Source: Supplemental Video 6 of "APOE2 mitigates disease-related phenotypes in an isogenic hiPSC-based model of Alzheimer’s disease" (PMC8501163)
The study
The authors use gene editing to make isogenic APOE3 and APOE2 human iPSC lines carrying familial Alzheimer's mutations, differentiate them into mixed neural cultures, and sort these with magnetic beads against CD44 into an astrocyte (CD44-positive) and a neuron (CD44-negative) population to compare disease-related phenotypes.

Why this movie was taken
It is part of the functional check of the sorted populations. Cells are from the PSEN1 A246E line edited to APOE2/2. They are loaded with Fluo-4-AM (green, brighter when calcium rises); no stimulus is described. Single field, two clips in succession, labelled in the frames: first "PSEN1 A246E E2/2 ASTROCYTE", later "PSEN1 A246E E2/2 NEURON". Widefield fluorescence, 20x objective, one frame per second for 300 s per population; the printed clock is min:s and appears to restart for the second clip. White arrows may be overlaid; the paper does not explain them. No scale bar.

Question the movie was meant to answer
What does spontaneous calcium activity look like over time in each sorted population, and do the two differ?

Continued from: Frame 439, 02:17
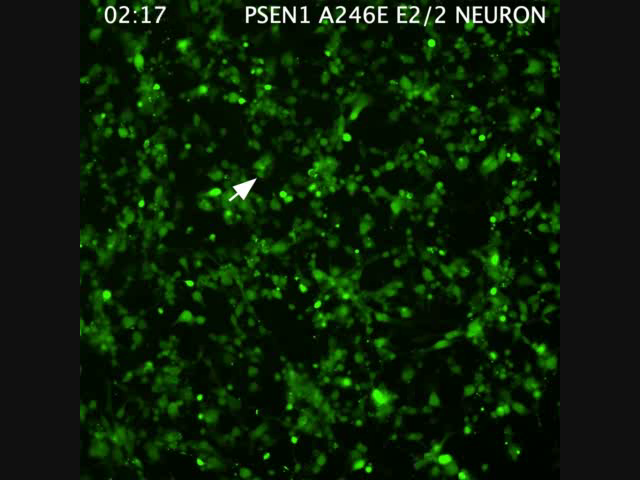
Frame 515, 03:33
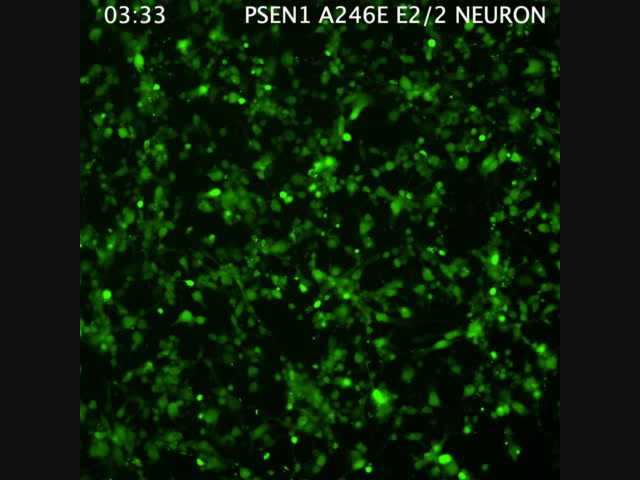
Part of a clump near the arrowed group raises its calcium slowly and keeps it raised. The rise begins about 02:20, steepens around 02:50, and levels off by about 03:20 at some 70 per cent above its earlier level, so it takes about a minute. That is far too slow for a spike burst. Gradually increasing firing, continued ER release with store-operated entry, stress or a residual glial cell could produce it; the field holds its focus, so a focus shift is less likely.

Elsewhere, cells repeat. The elongated cell that brightened at 00:47 does so again, rising about threefold between 02:53 and 03:01 and recovering over the next half minute, so its two events are more than two minutes apart and nearly identical in size. The first arrowed neuron fires steeply at 02:25, 03:05 and 03:29. The neuron arrowed second fluctuates at a raised level after its arrow disappears.

Two time scales thus coexist in this layer: brief, recurrent events that fit spike bursts, and rises lasting tens of seconds that look more like the astrocytes'. Neighbours of each active cell mostly stay level, with no sign of network recruitment.

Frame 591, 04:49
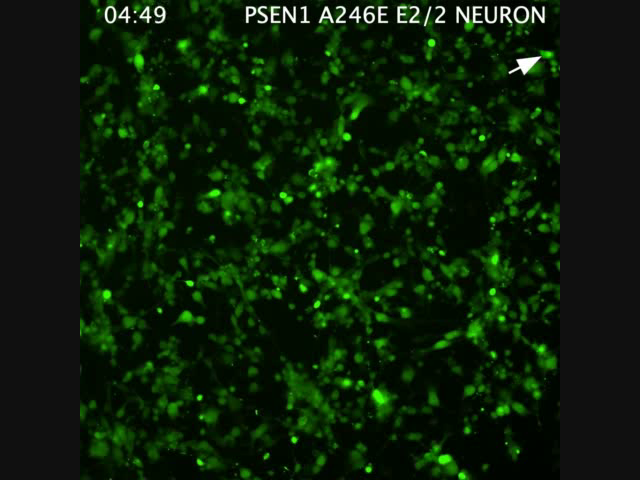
The newly arrowed neuron, at the field's edge, fires a train of calcium transients. From rest, its Fluo-4 signal jumps about fourfold at 03:43 within two seconds, halves within about four, and jumps again at 04:03, 04:13, 04:25, 04:33, 04:41 and 04:47, to almost the same height each time. This near-instant rise, exponential-looking fall and uniform peak are what bursts of spikes opening voltage-gated calcium channels should produce, with pumps and Na⁺/Ca²⁺ exchange clearing calcium in between. The intervals shorten from 20 seconds to about 6, and the calcium left between events rises, as if the cell were becoming more excitable. At 04:49 the last transient is already falling.

The first arrowed neuron also fires steeply at 04:19 and 04:45. Another small cell roughly triples its signal at 03:41 to 03:45 and stays high, fluctuating, to the end of the interval, which could reflect sustained firing or failing calcium clearance. A further small cell rises twice, at about 04:15 and 04:35. The clump that brightened earlier dims partly.

Neighbours of the train-firing neuron stay level, so even vigorous activity does not visibly recruit the network.

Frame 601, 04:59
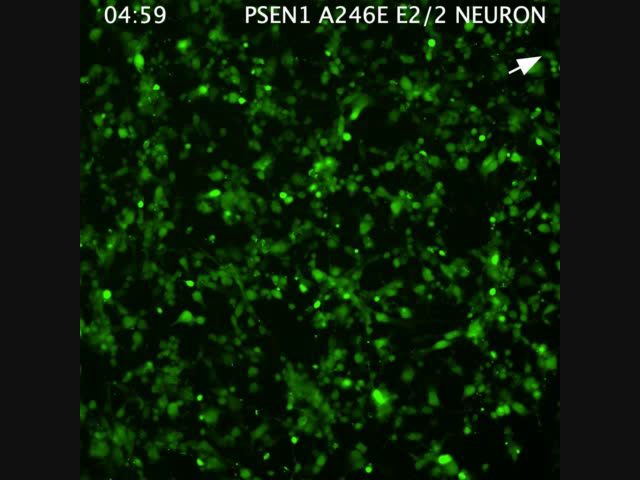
The arrowed neuron ends its train and clears its calcium. Its Fluo-4 signal falls from 04:49 to near rest by 04:55 and no further transient follows before the clip ends, although it remains slightly above its level before the train. Its calcium thus clears within several seconds, as after each earlier transient, which fits spike bursts ending and voltage-gated channels closing while pumps and Na⁺/Ca²⁺ exchange remove calcium.

Another neuron near the field's edge, which rose twice around 01:19 and 01:55, starts a third rise at about 04:49 and has doubled its signal by 04:59, still climbing. The small cell that became persistently bright at 03:43 stays raised. Adjoining cells and clumps do not follow either cell, so no network burst appears.

The two populations now differ in rhythm. The fastest neurons rise within about two seconds, lose half the rise in two to four, and repeat many times, whereas the fastest astrocyte events take about four seconds to rise and six to halve, and few cells repeat. The neuron-enriched layer also contains slow events like the astrocytes', so sorted identity and calcium rhythm do not match cell by cell, and nothing here reveals a PSEN1 or APOE2 effect.

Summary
The CD44-positive astrocytes mostly rest, but at least a dozen of about 300 cell bodies produce slow, single-cell calcium transients, probably ER release through IP3 receptors followed by pumping. The events are scattered through the five minutes, starting before 00:15. Two large ones begin together in distant cells at 02:00. At least three cells repeat: a small round one several times before 02:10, a thin spindle-shaped one at 01:22 and 03:28, and the second arrowed cell at 02:00 and 04:00.

The CD44-negative, neuron-enriched layer is clearly active. The first arrowed neuron fires throughout its clip, the second repeatedly from before its arrow, and the third gives seven near-identical transients between 03:43 and 04:47. Other cells in this layer rise slowly for tens of seconds. Neither layer shows a wave or synchronous burst.

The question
Largely answered for this field. Activity is local and unsynchronised in both populations, and the rhythms differ. Astrocyte transients rise in about 4–24 s and usually last 10–45 s (02:24, 04:36). The sharpest neuronal ones rise within about 2 s, halve in 2–4 s and recur every 6–20 s (04:49). By one threshold, about 4% of cell bodies are active in each layer, but about half of the active neurons repeat against about a quarter of the astrocytes. The matching APOE3 recording gave a similar contrast (5 of 10 against 0 of 7). These counts are approximate, because slow fluctuations blur the neuronal total. The neuronal layer also holds slow, astrocyte-like events, so the distinction is not cell by cell. One field each, without blockers, cannot show identity, mechanism or PSEN1 and APOE2 effects.

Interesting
1. The third arrowed neuron's transients come faster and faster, from 20 s apart to 6 s (04:49). Calcium left between events also rises, so excitability may be building up. The train is secure; its cause is not. In other PSEN1 A246E neurons, bursts needed external calcium and ryanodine receptors [PMC11341060]. Fluo-4 loading itself induced calcium spikes in rat suprachiasmatic neurons [PMC2835761]. Tetrodotoxin, RyR2 inhibition and a genetically encoded sensor would separate these.

2. One astrocyte fires twice, two minutes apart, at equal height but with a slower rise and a longer plateau the second time (02:24, 04:36). The store probably refills while IP3 builds more slowly. Phospholipase C inhibition and ER calcium sensors would test this.

3. Slow events in the neuron-enriched layer, including a clump that takes a minute to rise (03:33) and an elongated cell that fires twice, may be residual glia, progenitors or stressed neurons. MAP2/GFAP staining after imaging would tell.

